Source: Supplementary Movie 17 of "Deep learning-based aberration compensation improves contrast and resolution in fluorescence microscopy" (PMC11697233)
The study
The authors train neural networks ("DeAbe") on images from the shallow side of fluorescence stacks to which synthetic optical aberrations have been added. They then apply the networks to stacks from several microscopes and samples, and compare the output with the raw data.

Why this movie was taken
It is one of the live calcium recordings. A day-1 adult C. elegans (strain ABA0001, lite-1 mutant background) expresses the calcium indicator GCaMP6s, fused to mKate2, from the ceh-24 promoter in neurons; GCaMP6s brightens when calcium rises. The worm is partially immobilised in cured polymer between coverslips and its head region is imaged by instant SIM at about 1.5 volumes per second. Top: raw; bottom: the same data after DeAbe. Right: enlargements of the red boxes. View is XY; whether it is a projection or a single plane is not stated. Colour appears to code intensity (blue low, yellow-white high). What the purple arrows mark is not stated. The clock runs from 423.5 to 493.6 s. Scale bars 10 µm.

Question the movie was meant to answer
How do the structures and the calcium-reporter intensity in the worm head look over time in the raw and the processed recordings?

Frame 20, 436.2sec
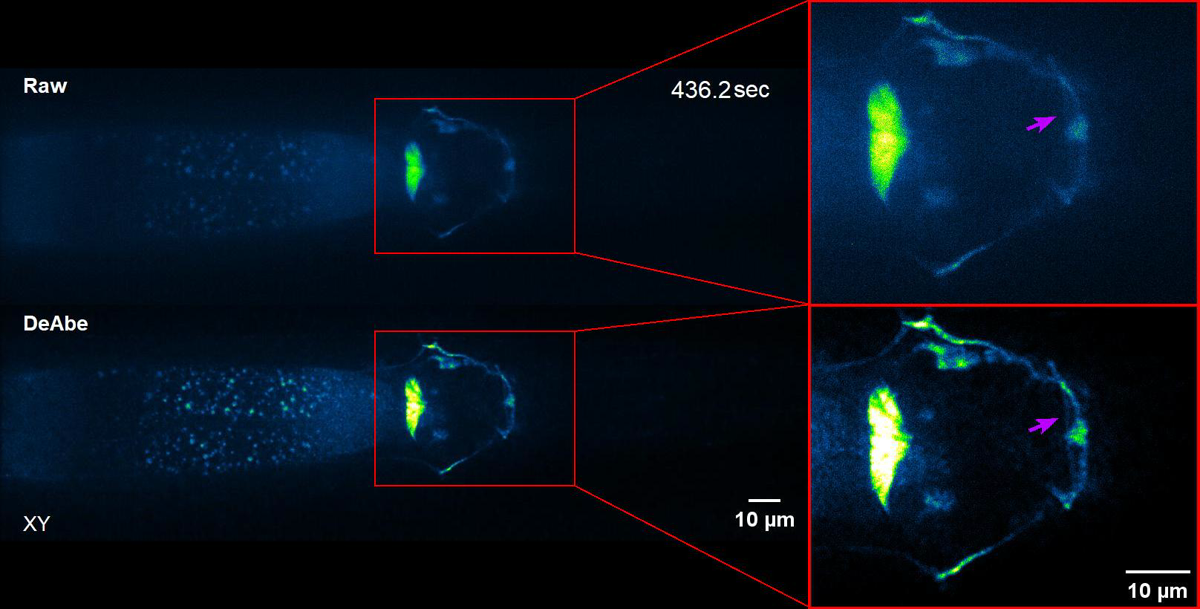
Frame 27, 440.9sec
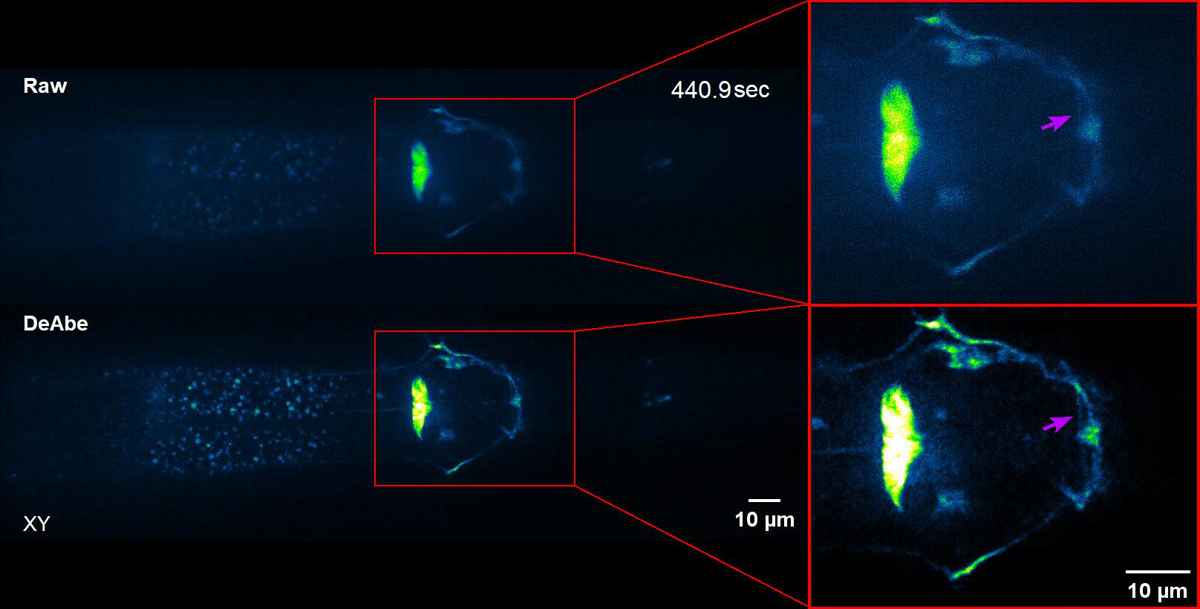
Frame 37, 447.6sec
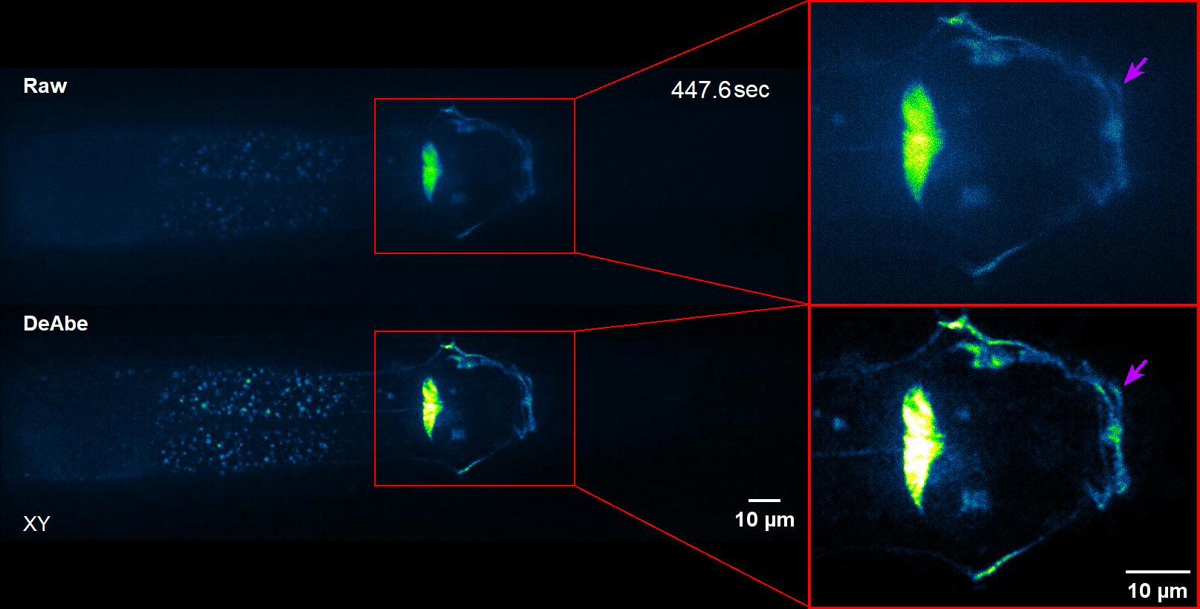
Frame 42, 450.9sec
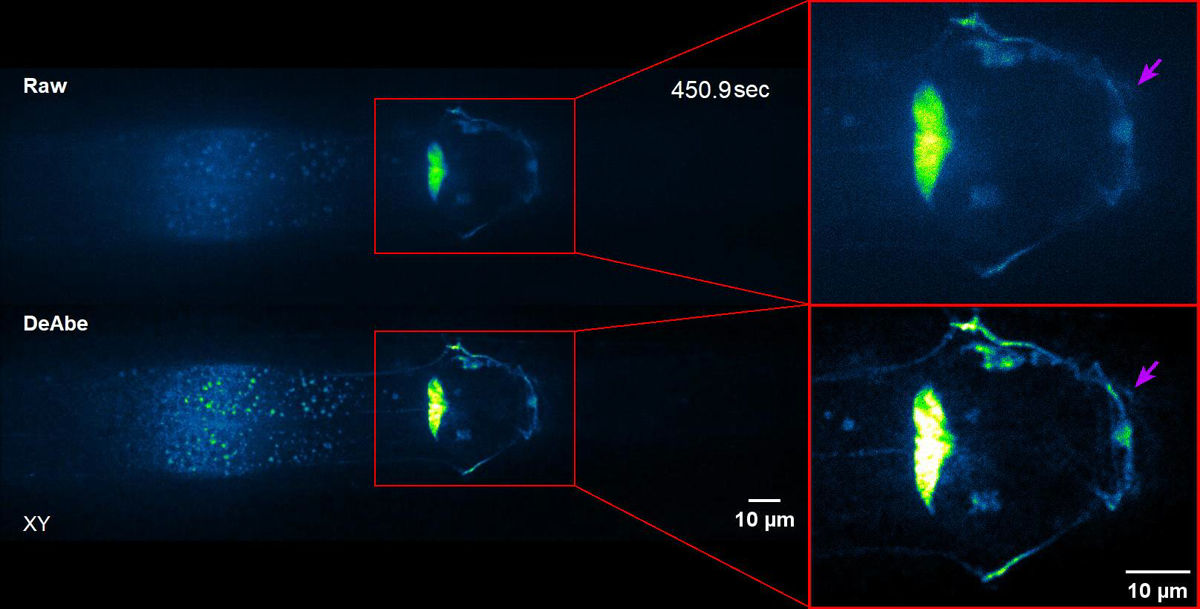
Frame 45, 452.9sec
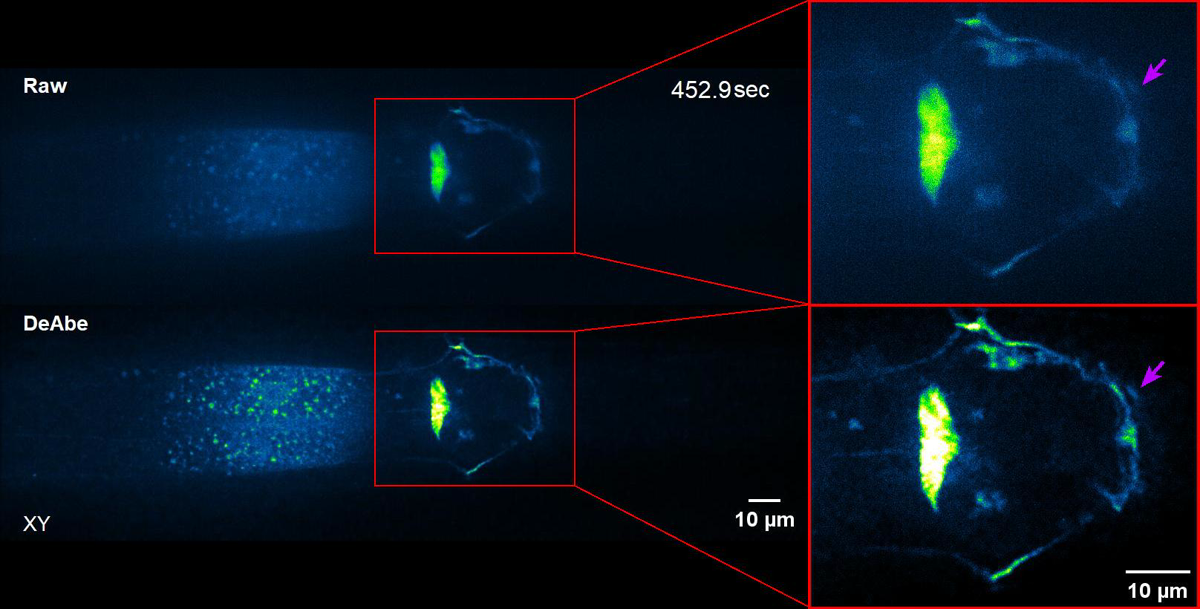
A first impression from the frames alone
One fixed gut site stalls alternate waves, delays the full ones and lies beside an independent starting point. Seen: the second, fourth and sixth rises fade here. The third and fifth slow and weaken just ahead of it before strengthening again, and a separate glow of the fifth starts close by. The tissue slides many µm over the movie while the site keeps its place relative to m8, so it belongs to the tissue and not to the field of view. Inference: it may be a junction between two cell rings with weak gap-junction coupling or poor excitability.

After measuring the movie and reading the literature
Worm gut waves fail when too soon
In one restrained worm, 12 of 23 calcium waves followed along the front gut died partway, at places up to 48 micrometres apart rather than at one fixed spot, and waves arriving after a longer rest tended to travel further and faster.

First, what went against the claim and what could not be tested. The idea of one fixed stalling site fails: in the 12-minute recording of the same worm (Movie 15), 12 failing waves stop anywhere from 56 to 104 um behind the m8 muscle. A second worm, cell borders, gap-junction mutants and other Z planes could not be examined, so cause is untested.

What is seen. The glow behind the pharynx is the gut, crossed every 10-12 s by a calcium wave. In the clip, 3 of 3 even-numbered rises die at about -80 to -90 um and rises 1, 3 and 5 reach the front. Gut granules keep their place relative to m8 to about 1 um while the worm slides about 20 um, so this is tissue behaviour rather than drift or focus. Two of three full rises slow at -50 to -70 um, and one of three has its own starting point near -92 um. These are neighbouring places, not one.

The longer recording suggests why the clip looked fixed: its three failing waves came after similar rests (8-11 s). Across 12 failing waves, the longer since the front last fired, the further forward the wave gets (rho 0.84; 0.79 for the 9 outside the clip). Independently, the 10 full forward waves cross the slow zone in about 4 s after short rest and about 1 s after long rest (rho -0.91; one wave's time window was corrected after the first run, and without that wave the value is -0.93). Calcium lasts about three times longer at the front than at -85 um.

Limits. Three of 12 failing waves died despite 21-23 s of rest. Whether a wave succeeds or fails is not significantly tied to rest once alternation itself is allowed for (p 0.06). Dropping two odd waves leaves rho 0.69, p 0.09, n=7 outside the clip. Stronger rear waves also travel further, and speed further back depends on rest too, so this is not a property of one spot.

Best reading: propagation limited by recovery, with the front recovering last. That is inference from timing. A cell-ring border may still add to the slow zone.

The paper's Supplementary Fig. 40 shows one full wave and a gut trace whose quicker rhythm after 400 s is visible, with no mention of failing waves. Incomplete 'echo' cycles are known, mainly in mutants (PMC9374441), and backward waves have been reported. What may be new is the dependence on recovery time, in one restrained, illuminated animal.

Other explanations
(1) Fixed weak gap-junction border as the place where waves stop (about 10%): the clip's 3 stalls lie within about 10 um, but 12 stops span 48 um and a backward wave crosses without stalling. As a modifier it stays open: the -50 to -70 um slow zone recurs after short recovery (e.g. idx 386, 409, 475), and a weak border would also conduct worse in unrecovered tissue. Deciding test (membrane or nuclear marker, inx-16 mutant) cannot be run here.
(2) Alternation set upstream, weak rear waves simply decaying (about 20% as main cause): rear size matters (partial rho 0.60), but recovery matters more (0.80) and full waves also slow with short recovery.
(3) Focus, field of view or display (<5%): granules registered, effect in raw panel, data are maximum projections by the paper's caption.
(4) Overlap of cells in projection shifting fronts: lobes differ by up to about 1.4 frames, so sub-second differences, including part of the separate start, are less secure than the 2D picture of frame 70.

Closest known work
Nearest opened: PMC9374441 (eLife 2022). Same: short (<17 s), often incomplete 'echo' cycles in unc-43, flr-1 and acd-3/del-5 mutants, and it cites Teramoto & Iwasaki 2006 for early termination of the gut wave. Differs: mutants, scored largely by behaviour; no stop position or speed against recovery time in the passages read.
PMC2409367 (opened): cites Nehrke 2008 for backward waves; long cycles tend to be followed by short ones. Differs: no wave positions.
PMC9120479 (opened): regular gut waves about every 45 s in wild type. Differs: no partial waves in passages read.
PMC13273741 (opened): cites Peters 2007, inx-16 loss disrupts the wave. Differs: mutant, behaviour.
Not readable here: Teramoto & Iwasaki 2006, Peters 2007, Nehrke 2008, Espelt 2005; they may already show partial waves.
Left as possibly new: stop distance and crossing time against recovery time in a worm without a known gut-clock mutation, n=1 worm.

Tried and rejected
Drift and focus as causes: rejected. One fixed stall site: rejected (12 stops). Strict every-other-wave rule: fails after about 510 s. Success-versus-failure recovery comparison: withdrawn as independent evidence after shuffling (p 0.06). Crossing time versus recovery first gave rho -0.45, p 0.19 because wave idx 386 returned -2.4 s: its window took in the next, backward wave (idx 397). Ending the window at idx 392 gave 4.1 s and rho -0.91; leaving 386 out altogether gives -0.93, n=9. This correction was made after seeing the result. Waves 386 and 475 fade and relight ahead; calling them full is a judgement. Checks failed (code, memory) and were rerun; the first Movie 15 m8 track was replaced. Movie 15 steps are 1.33 s.

